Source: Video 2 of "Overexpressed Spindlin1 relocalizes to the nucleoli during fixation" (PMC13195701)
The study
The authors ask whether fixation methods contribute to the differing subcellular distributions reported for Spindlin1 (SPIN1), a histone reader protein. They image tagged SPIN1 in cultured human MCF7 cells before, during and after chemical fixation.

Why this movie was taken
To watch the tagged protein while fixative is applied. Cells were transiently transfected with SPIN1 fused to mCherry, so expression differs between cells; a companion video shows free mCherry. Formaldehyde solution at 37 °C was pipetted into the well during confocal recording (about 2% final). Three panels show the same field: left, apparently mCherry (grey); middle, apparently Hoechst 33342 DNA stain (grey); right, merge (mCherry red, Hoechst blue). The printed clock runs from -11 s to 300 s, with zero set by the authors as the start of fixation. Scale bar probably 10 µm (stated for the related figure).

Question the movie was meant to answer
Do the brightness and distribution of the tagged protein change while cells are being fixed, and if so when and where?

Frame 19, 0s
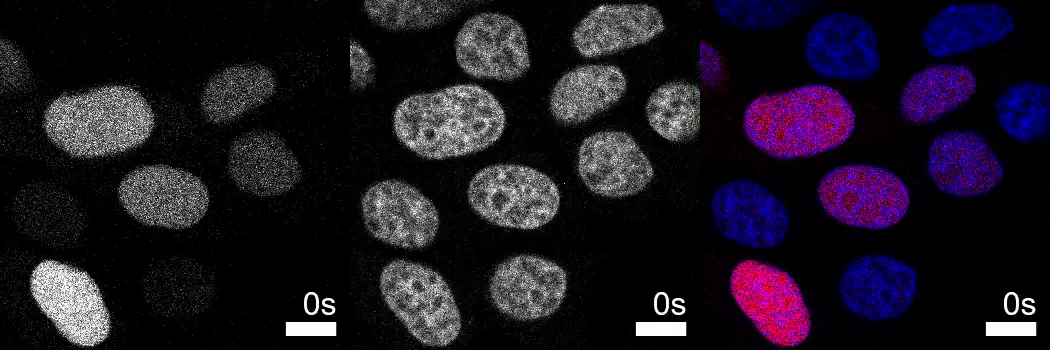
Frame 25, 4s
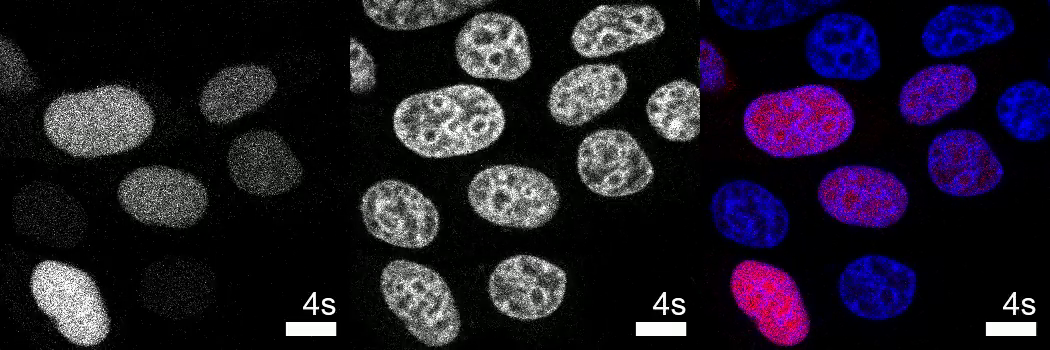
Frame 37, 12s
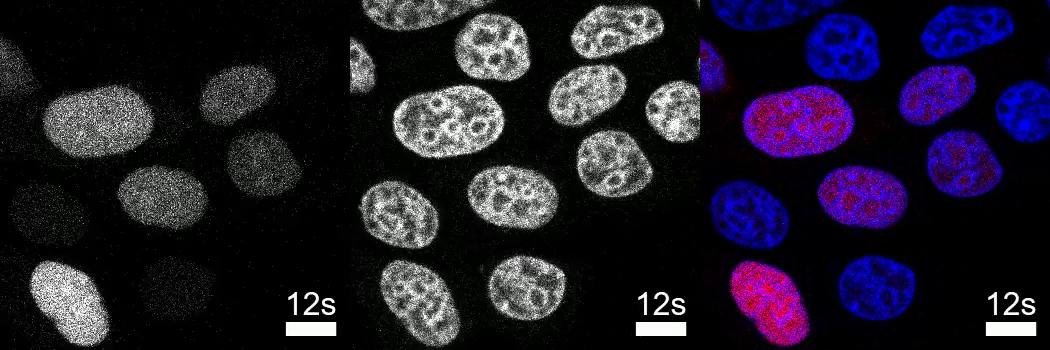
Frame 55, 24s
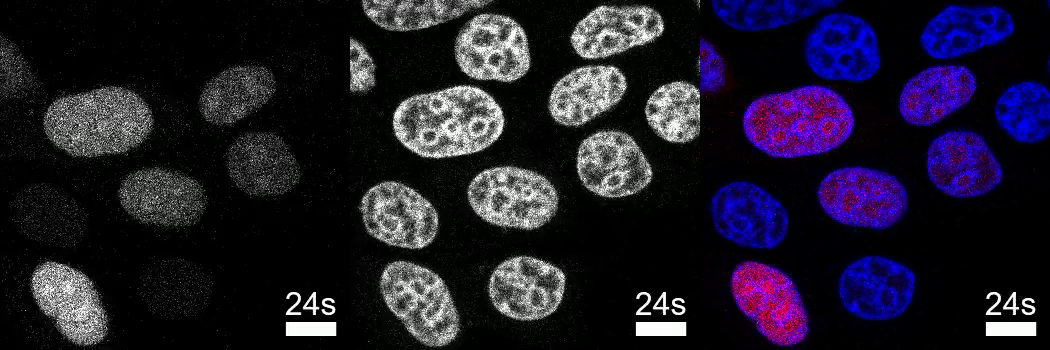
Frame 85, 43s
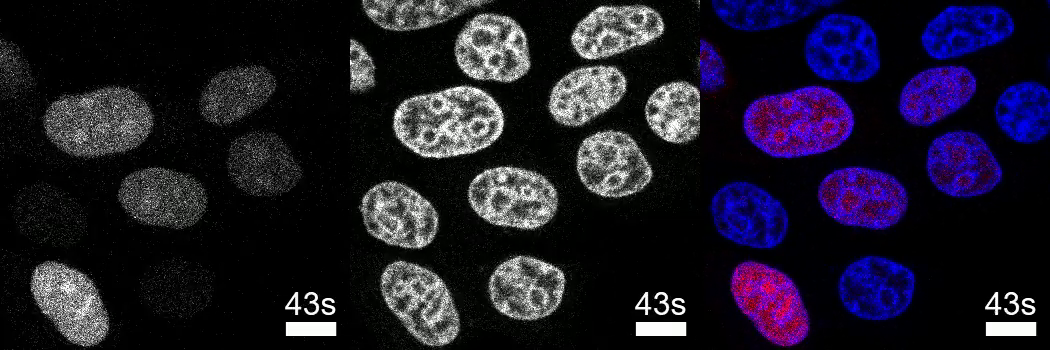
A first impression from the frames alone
SPIN1 nucleolar contrast appears during fixation and stops growing well before the tag stops dimming. Frames and notes: nucleolar SPIN1 is about equal to the nucleoplasm in living cells. It is about 1.2-1.4 times at 12 s and 1.4-1.5 times at 43 s, then roughly flat, while both compartments keep dimming to about 90 s. Inference: at least two processes run on different clocks, an early sorting or differential-survival step that ends at about 40 s and a slower chemical change of mCherry. If sorting is real, about 40 s would mark when crosslinking immobilises most SPIN1, so the contrast acts as a rough clock for fixation inside the nucleus. A final image would be misread as native nucleolar enrichment.

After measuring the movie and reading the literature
Nucleolar SPIN1 contrast during fixation: already plotted
When fixative reaches these cells, tagged SPIN1 comes to look about 1.5 times brighter in nucleoli than around them, which the paper already plots; a separate, faster clock for this contrast is not established, since two of five well-exposed nuclei fit one shared clock, one fits two, and two cannot decide.

The tests that would settle cause (z-stacks, a fixative-insensitive tag, FRAP, a buffer control) could not be run. What the film can test is timing.

As formaldehyde reaches these MCF7 cells, SPIN1-mCherry, even across the nucleus in life, comes to stand out in nucleoli in 7 of 7 measured nuclei. In the five well-exposed ones the nucleolus-to-nucleoplasm ratio rises from 1.00 to 1.24 at 10-18 s, 1.41 at 42-50 s and 1.47-1.53 later, while nucleoplasm dims to about half by 90-110 s. Noise scales linearly with brightness and dim and bright nuclei agree, so display is not the cause. Focus blur cannot lift a ratio from 1 to 1.5, but a jolt at addition makes the first seconds unreliable.

The first reader held that contrast stops at about 40 s, on its own clock. It does not stop: all 7 nuclei gain a further 0.08-0.19 between 40-60 s and 200-300 s. On clocks the nuclei disagree. The central and brightest fit one time constant in all seven fit windows, with power of 0.95 or more to reveal a 15 s contrast clock. The lower-right nucleus prefers a faster contrast clock in all seven; the large nucleus changes with window; the upper-right and the two dim nuclei lack power. Contrast also leads dimming at 3-10 s in 7 of 7 nuclei and at 40-50 s in 5 of 7. I therefore put a single effective clock at 55%, and a small head start for contrast remains possible. That 40 s marks immobilisation is untested here, and published work finds formaldehyde fixation of cytosolic proteins takes over an hour.

In the control, free mCherry stays darker in nucleoli, yet its ratio rises in 5 of 5 nuclei, about 0.60 to 0.76. At 10-18 s its fold change is not distinguishable from that of SPIN1 (p = 0.69, five against five); from 18 s SPIN1 is higher. A generic tag component plus a SPIN1-specific one is my inference. The paper's truncations and antibody staining of untagged SPIN1 support the specific part; this movie cannot separate movement from unequal dimming.

The paper plots both compartments and the ratio over time for both constructs (Fig. 1B-C) and attributes contrast to slower nucleolar signal loss. That fixed images mislead is its main message. Live imaging of a disordered protein during fixation, steady after about 100 s, is also known. The observation is real and reported; the two-clock reading is not established. What is left is an inconclusive fit and a control comparison already visible in Fig. 1C.

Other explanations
(1) Early sorting ending at about 40 s plus slower dye chemistry (first reader). For: lower-right nucleus in 7 of 7 windows, large nucleus in 4 of 7, early lead of contrast in 7 of 7 nuclei. Against: central and brightest nuclei favour one clock in 7 of 7 windows with power 0.95-1.00; ratio still gains 0.08-0.19 after 40-60 s in 7 of 7; early lead coincides with the focus jolt. A modest head start for contrast, about 30%; the specific 40 s end and crosslinking clock, about 8%.
(2) Pure differential dimming of mCherry without movement. For: free-mCherry nucleoli also dim less. Against: untagged SPIN1 is nucleolar by antibody after fixation, GFP/YFP fusions redistribute too (data not shown in the paper), and N-terminal constructs enrich. About 20% for this movie.
(3) Focus shift. For: real jolt at addition, later wobble in both movies. Against: blur pulls a ratio towards 1, not from 1.0 to 1.5. Cannot make the effect, can distort its kinetics and the early control rise.
(4) Display scaling, clipping, saturation. Rejected for the effect: linear noise and similar folds in cells about 14-fold apart in brightness. Saturation may still slow the apparent early rise in the brightest nucleus, one of the two that fit one clock.
(5) Photobleaching. No unfixed control; the plateau under continued scanning argues it is small.

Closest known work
Nearest opened: PMC13195701 (source): the same movie, with both intensities and the ratio plotted over time. Left as new: only fitted kinetics, which are inconclusive, and the comparison of fold changes with free mCherry, whose raw curves are already in Fig. 1C.
PMC9817179 (Irgen-Gioro 2022, passages opened): real-time EGFP-FUS(IDR) during PFA, changing at once and steady after about 100 s; a kinetic model of unequal fixation rates. Same kind and time scale; puncta, not nucleoli.
PMC6288139 (2018, passages opened): cytosolic EGFP drops to 30% with 4% formaldehyde, attributed to aldehyde acting on the fluorophore; formaldehyde fixation of cytosolic proteins takes over an hour. Speaks against 40 s as the time by which most protein is fixed, though it did not test nuclear SPIN1.
PMC2645674 (Schmiedeberg 2009, passages opened): binding shorter than about 5 s is lost on fixation; end points only.
PMC9543561 (Zarebski 2021, Translocation of Chromatin Proteins to Nucleoli): title seen in a reference list, could not be opened, not returned by search. Probably the closest precedent; content unchecked.
PMC10201523 (keyword passages only): review of fixation artefacts.

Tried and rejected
Pooled five-cell fits rejected: ratio tau runs from 14 to 55 s with end point. My first version leaned on the group fit of three nuclei; fitted singly, one of the three, the large nucleus, does not decide, so that claim is withdrawn. A first completion table set zero dimming at 4.7 s and overstated the early lead of contrast; replaced by a pre-fixation baseline. First control measurement with tiny hand-seeded spots gave a larger rise (0.54 to 0.74-0.85), replaced by local registration and larger nucleolar areas after a failed script. In the control, separate clocks were preferred in one of six fits (all cells, 0-150 s, dBIC 9.2), where focus wobbled. Hoechst darkness alone does not pick nucleoli, so areas came from the late red image, which slightly favours late contrast. Saturation, clipping, gamma and repeated frames checked. Searches found no closer kinetic study.

